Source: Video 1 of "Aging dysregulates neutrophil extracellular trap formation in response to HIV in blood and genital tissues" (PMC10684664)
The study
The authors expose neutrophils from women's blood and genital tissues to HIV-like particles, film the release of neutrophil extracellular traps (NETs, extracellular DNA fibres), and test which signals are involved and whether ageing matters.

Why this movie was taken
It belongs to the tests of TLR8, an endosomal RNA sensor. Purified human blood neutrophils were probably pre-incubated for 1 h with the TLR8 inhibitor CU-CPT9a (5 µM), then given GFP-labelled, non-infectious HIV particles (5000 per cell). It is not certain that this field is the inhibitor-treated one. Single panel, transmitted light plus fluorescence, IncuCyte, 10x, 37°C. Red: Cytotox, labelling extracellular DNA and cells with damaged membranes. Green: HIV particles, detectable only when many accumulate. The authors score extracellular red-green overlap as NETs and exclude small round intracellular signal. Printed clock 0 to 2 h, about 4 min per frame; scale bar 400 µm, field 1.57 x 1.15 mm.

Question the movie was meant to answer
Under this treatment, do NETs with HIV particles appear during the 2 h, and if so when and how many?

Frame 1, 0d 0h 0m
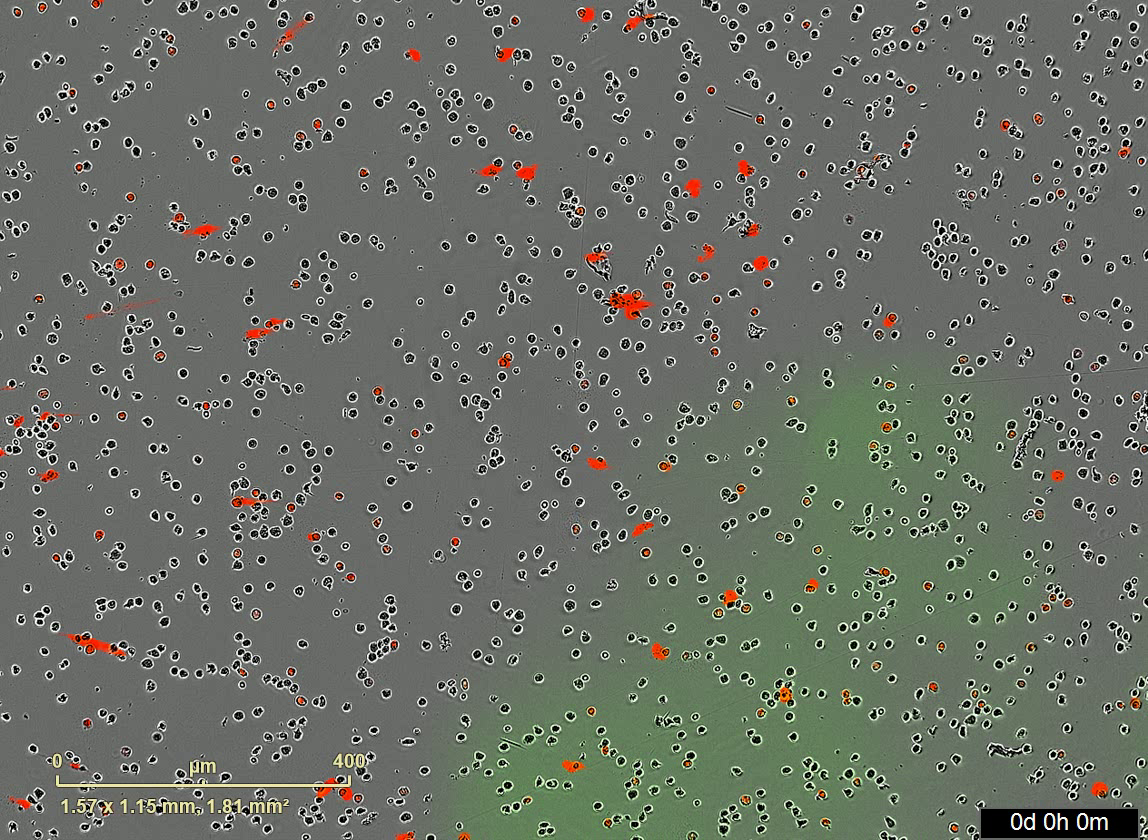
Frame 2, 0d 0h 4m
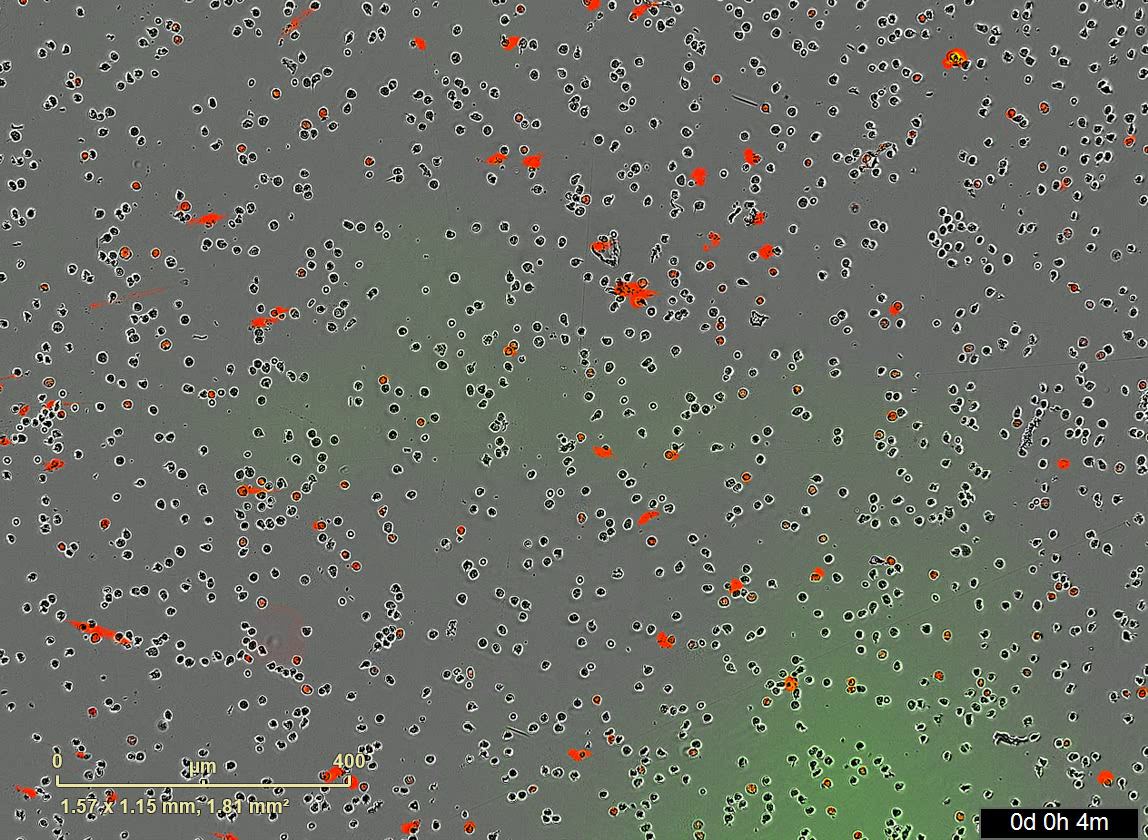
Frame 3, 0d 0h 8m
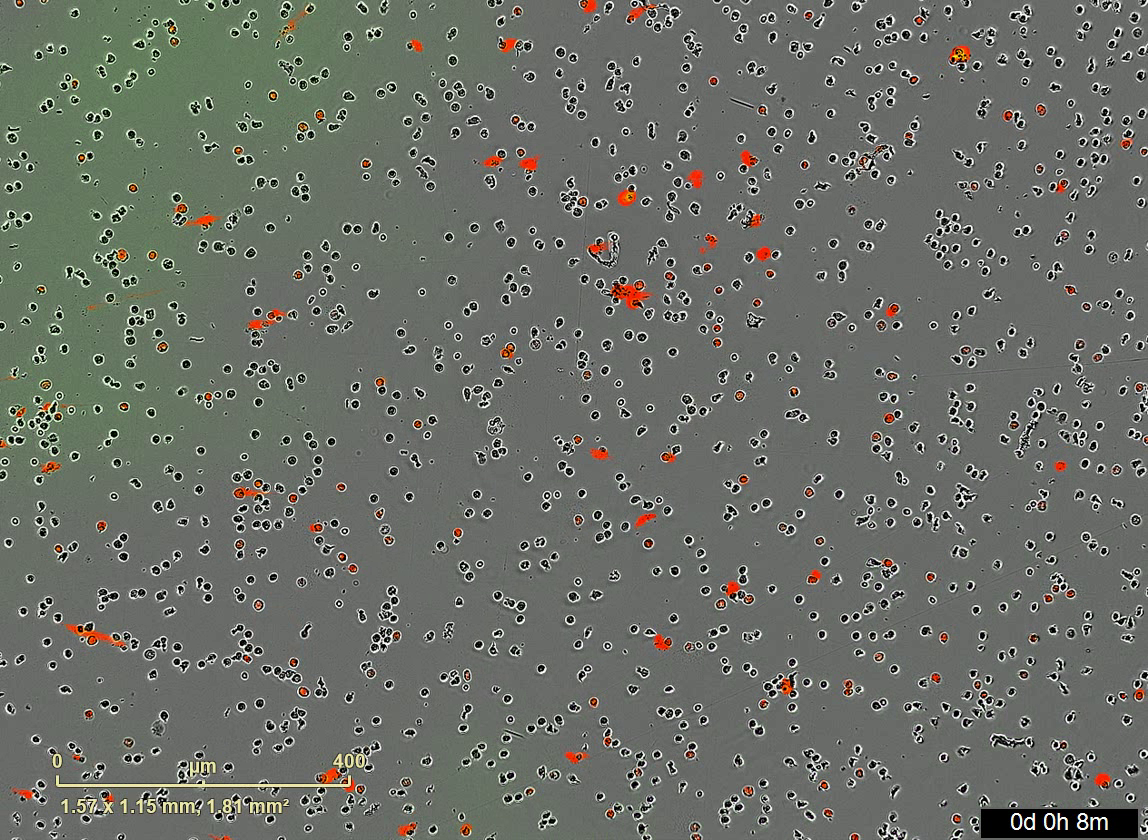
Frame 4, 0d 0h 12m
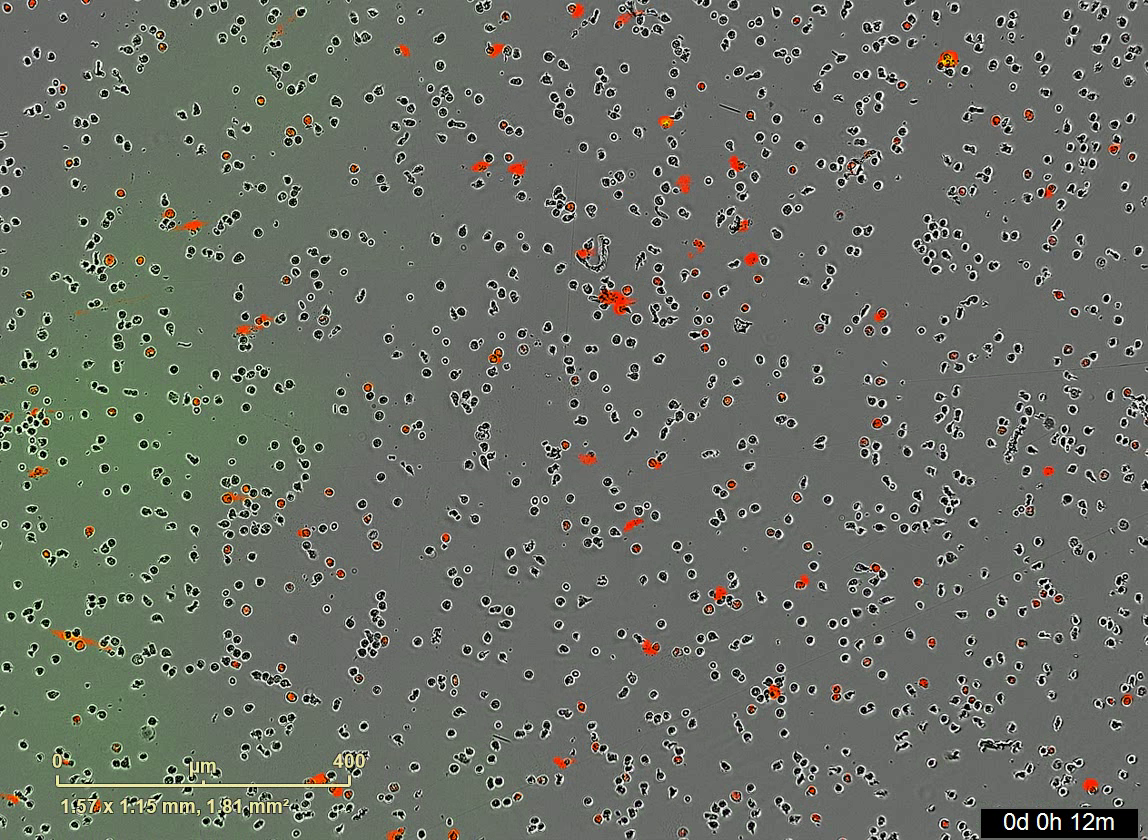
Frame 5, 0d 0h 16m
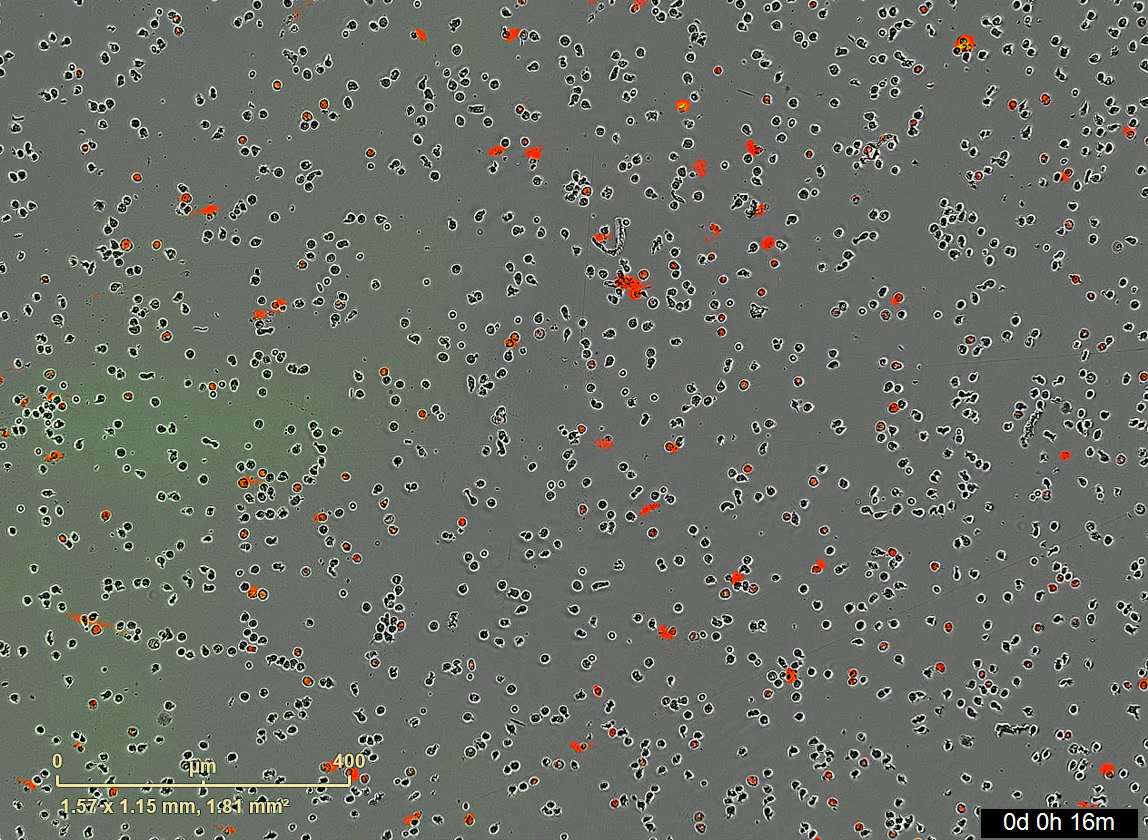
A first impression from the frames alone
Early extracellular DNA disappears while permeabilised cells beside it stay bright. Seen: the starting patches fall to about 40% of their Cytotox signal by 32 min and about 15% by 52 min, by a steady proportional loss. Permeabilised cells of similar starting brightness keep about 90% and then 70-75%. Uniform bleaching or focus does not explain the difference. Neutrophils beside the examined patches do not increase. Inference: nuclease digestion, dispersal of loosened chromatin, or faster dye loss from open DNA. A single-time NET count would miss this turnover.

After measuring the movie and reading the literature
Spilled neutrophil DNA fades before dead cells
In one movie, 29 of 33 smears of DNA present at the start lost more than half their dye signal by 52 minutes while most dead-looking cells of comparable brightness beside them (15 of 24) kept at least 70%, a contrast that was only weak in the second movie and whose cause, DNA breakdown or dye loss, was not tested.

The tests that would settle the cause, re-staining, EDTA or DNase inhibition and cell-free DNA, do not exist in the source and could not be run. What follows is the seen part first.

Seen: the field opens with extracellular smears and streaks that are red and carry no obvious virus signal. In Video_1 the median of 33 patches falls to 47% at 32 min, 20% at 52 min and 5% at 76 min; 29 of 33 are below half at 52 min. Ninety cell-sized red objects keep 89%, 74% and 50%, with wide spread. Among 24 bright cells, 15 still hold at least 70% at 52 min and 9 have faded. Phase sharpness is steady. The reader's contrast stands for this movie, but not its steady proportional loss: a sigmoid fits better in 30 of 33 patches, with early saturation and a display floor possible.

Dead cells are not permanently bright. All 15 plateau cells are below half by 2 h, and in at least 3 of 7 hand-picked objects red material appears outside the body before vanishing. Many traces reach the floor together near 96 min, alongside a small frame-wide step in red, so timing should not be over-read. Pale ghosts are weak evidence because overlay hides phase.

Video_2 repeats the patch loss (21 of 22 below 25% at 52 min), but its cell-sized objects fade almost as fast (34% against 25% at 16 min). The contrast is therefore strong in one of two movies, which counts against a general rule.

Untested cause: digestion of open chromatin leads at about 45%; dye loss from DNA still present is close at about 35%. Cells were in HBSS with no nuclease stated. Fading in place with no ring gain argues against large spread, not against dye loss.

Virus-coated objects kept more corrected red than bare patches in five of six cases, all three in Video_2 and two of three in Video_1. Six objects of differing age and compactness cannot show shielding.

The paper scores red-green overlap, so these bare patches do not enter its NET curves. I found no mention of the loss in Figures 1, 2 and 6, the supplement or the passages read. The nearest known work shows NET-DNA signal loss within 1.5 h with added serum or nuclease, and necrotic chromatin needing cofactors. What remains new is a live, object-level contrast in one movie: an ordinary process, useful mainly as a caution about single-time DNA counts.

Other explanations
1) Dye loss or faster bleaching of accessible dye, DNA still present: about 35%. For: smooth in-place fading, nearly parallel loss of cells and patches in Video_2, shared steps. Against: cells at 0.91 with patches at 0.23 in Video_1, which excludes only uniform bleaching; new objects still arrive bright red after 1 h.
2) Dispersal or detachment into the medium: about 12%. For: dilution could go unseen. Against: no ring gain in Video_1 (p=0.18) and a falling ring in Video_2 (p=0.01), with gradual loss.
3) Uptake by neutrophils: about 3%. Retention does not follow local cell density (rho -0.18, p=0.34; Video_2 0.06, p=0.77), a crude measure; individual neighbours were not tracked.
4) Display scaling or focus as the main cause: about 5%. Sharpness is steady and comparable-brightness cells differ, but scaling probably shapes the curves.

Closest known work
Nearest: PMC9959986 (opened). Same: SYTOX-stained NET signal falls within 1.5 h, to 26% in 5% serum and 2-4% with nucleases. Differs: nuclease or serum added, PMA-induced, no dead-cell comparison in the passages read.
PMC4535789 (opened): serum degradation of NETs and of primary and secondary necrotic chromatin; necrotic chromatin needs opening cofactors. Patient serum assays, no live contrast.
PMC8323900 (opened): DNase1-family breakdown of chromatin, helped by histone displacement.
PMC10002918 (opened): review, no matching case in passages read.
PMC10285529 (opened): live NET counts grow; no loss reported in passages read.
Left as new: only the object-by-object live comparison with dead cells without stated serum or nuclease, clear in one movie.

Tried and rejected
Uniform bleaching: rejected for Video_1 (0.91 against 0.23); not rejected by the weak contrast in Video_2. Steady proportional decay: rejected by fit in 30 of 33 patches, with display caveats. Spread into the surround: no gain. Dependence on cell density: none found. Defocus: steady. Strictly one-by-one emptying of dead cells, claimed in my first draft: withdrawn, because many traces reach the floor together near 96 min. Phase ghosts as proof of DNA loss: withdrawn, overlay hides phase. Searches found no direct match for serum-free spontaneous loss or virus shielding (titles and abstracts only).

